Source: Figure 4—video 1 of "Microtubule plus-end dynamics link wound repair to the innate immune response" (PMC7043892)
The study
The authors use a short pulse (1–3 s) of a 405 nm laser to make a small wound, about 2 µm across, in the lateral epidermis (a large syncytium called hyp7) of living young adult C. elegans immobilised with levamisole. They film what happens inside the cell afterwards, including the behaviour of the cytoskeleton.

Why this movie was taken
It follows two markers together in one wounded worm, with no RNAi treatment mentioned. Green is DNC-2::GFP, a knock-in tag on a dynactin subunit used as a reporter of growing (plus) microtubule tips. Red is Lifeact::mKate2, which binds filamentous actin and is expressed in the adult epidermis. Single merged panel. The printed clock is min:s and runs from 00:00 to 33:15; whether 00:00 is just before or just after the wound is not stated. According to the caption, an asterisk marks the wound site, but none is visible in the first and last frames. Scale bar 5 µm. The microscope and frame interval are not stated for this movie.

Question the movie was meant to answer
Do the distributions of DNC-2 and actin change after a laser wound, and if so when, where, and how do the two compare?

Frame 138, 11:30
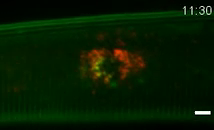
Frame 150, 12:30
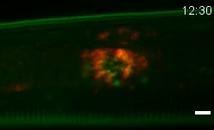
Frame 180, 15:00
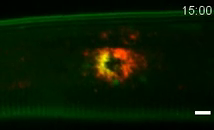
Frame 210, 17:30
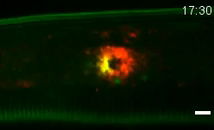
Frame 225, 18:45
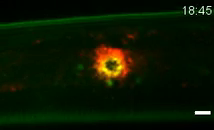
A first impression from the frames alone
DNC-2 appears to swing repeatedly between the two flanks of the wound while actin stays steady. The DNC-2 maximum alternates in order rather than wandering. It lies on one flank at 11:30, the opposite flank around 13:15-13:30, back on the first at 15:00-17:30, the opposite at 19:45-20:45, the first at 24:30-26:00, the opposite at 28:30-30:15, and the first again at 32:45-33:15. Later reversals are about 3-5 min apart, giving a cycle of roughly 8-10 min. The notes treat these as separate switches, but together they suggest an oscillation or a travelling patch. From 20:45 to 26:00 the maximum passes from one flank, through the side away from the bright border line, to the other, and it may do so again from 29:15 to 33:15. Lifeact on the same flanks stays nearly equal. Possible causes (inference) are a microtubule array pulled back and forth by dynein, waves of plus-end growth, or dynactin cargo exchanged between opposing arrays. Periodic tilt or muscle twitching that moves a DNC-2 layer in and out of focus is the main alternative. Only about three cycles are visible, in one worm.

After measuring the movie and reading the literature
A motor helper switches sides around one wound
In the single wound filmed, a microtubule-associated motor helper (dynactin) became brighter on one side of the closing hole and then on the other, four times in a way that could be trusted, while actin stayed evenly spread; the switching was irregular, and a slight tilt of the worm has not been ruled out.

What could not be tested comes first: there is one DNC-2 movie, one wound and no depth information, and one control, a tilt-like background gradient, came out partly against a biological reading.

In a wounded worm epidermis, dynactin (DNC-2) gathers at the inner edge of the actin collar as the hole closes. The first reader proposed that it then swings from flank to flank. Of the six reversals listed, four stand (near 14:15, 19:15, 22:40 and 27:00). DNC-2 lies strongly left at 15:00-17:30, right at 20:00-21:00, weakly left at 23:30-24:30 and 26:00, and right again at 29:00-29:30, while Lifeact stays nearly even. From 19:30 to 31:00 the flanks are anticorrelated (r=-0.71), and their sum varies by 12% against 51% and 29% separately; that window was chosen afterwards and holds some clipped pixels. At 15:00-15:30, with almost no clipping, the two markers already disagree.

The stronger wording fails. A 7.3 min peak is no sharper than red noise gives (p=0.15; p=0.19), half-cycles are uneven, a flicker occurs at 25:00, and only one left phase is strong. The patch passes back and forth through the lower side; it does not circle. The first reversal coincides with a focus-like step at 12:15 and the last falls in dimming frames.

The main worry is optical. Background steps at 12:15, 17:30 and 23:30 suggest refocusing (inference). The left/right background ratio correlates with the DNC-2 index (-0.73 raw, about -0.3 to -0.5 detrended), and striations on the right and the slope of the body edge correlate weakly before differencing. The worm may have rolled or tilted. Against this, two of three steps changed background by about a third without changing the DNC-2 side, and green blobs, Lifeact sharpness and Lifeact rim balance do not follow (r=0.07-0.20), although these controls are imperfect.

EBP-2, another plus-end marker, shows repeated switching in 0 of 4 wounds, three of them filmed for only 8-12 min. ARX-2, in one wound over 31 min, stays balanced left-right.

The paper says only that DNC-2 is recruited similarly to EB1; Figure 2E shows stills, and no opened figure plots DNC-2 by angle. The nearest other paper opened, PMC5552355, has plus-end tracking of GFP::DNC-2 and dynactin-dependent spindle rocking in embryos. What remains new is an irregular change of flank by dynactin around one wound, more likely real than not, cause untested. Depth-summed stacks of several DNC-2 wounds would settle it.

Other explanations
1. Tilt or slow roll acting on a DNC-2 layer at another depth from actin, about 35%. For: the left/right ratio of green background far from the wound correlates with the index (r=-0.73 raw, -0.39 to -0.50 detrended; nearer windows -0.29 to -0.41; strongest at zero lag; -0.6 over a longer window); striation contrast on the right (r=-0.38) and the slope of the body edge (r=0.37) also correlate raw. No p value corrected for autocorrelation was made. Against: those last two vanish in step-to-step changes (0.01, -0.03), left-right striation difference is weak (0.24), and red rim, red sharpness and blobs do not follow. A uniform focus step cannot exclude tilt.
2. Periodic oscillator or travelling wave, under 10%: not distinguishable from red noise, back and forth instead of circling, uneven half-cycles, one strong left phase only.
3. Bleed-through, clipping or display, under 5%: the main reversals stand with 0, 0.1 or 0.2 red subtraction, and even red cannot bleed into an uneven green.

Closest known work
PMC7043892 (source, opened): same movie; DNC-2 recruited at the inner actin edge; no side switching. PMC5552355 (opened by passages) is the nearest other paper: GFP::p50/DNC-2 tracks growing plus ends through EBP-2 in C. elegans embryos, and dynactin CAP-Gly mutants have dampened anaphase spindle rocking that normally lasts about 100 s. Same protein and a back-and-forth dynein-linked movement; differs in being spindle poles in embryos, and much faster. What is left as new is DNC-2 brightness changing flanks around one epidermal wound while actin stays even. PMC7855202 (opened by passages): review of worm wound repair, says that how microtubule dynamics regulate closure is little understood; the passages found do not describe dynactin at wounds. Seen in search only: PMC5053806 (DAPK-1, Patronin and microtubules in wound repair), PMC11658709 (rotating and oscillating Rac1 domains in Dictyostelium). Eight searches gave no report of dynactin or plus-end proteins switching sides around a single-cell wound.

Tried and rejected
Periodicity (not significant). Circling wave (passes through the lower side both ways). Red bleed-through and clipping as the cause of the main reversals. Focus-like steps as their cause (only the 12:15 one coincides with a listed reversal). Blob, red sharpness and red rim as tilt proxies (r=0.07-0.20, imperfect). Not rejected: the background gradient as a sign of tilt. The fig2-video5 time axis in the a check plot was stretched (the printed clock ends near 20:00), so only its shape was used.

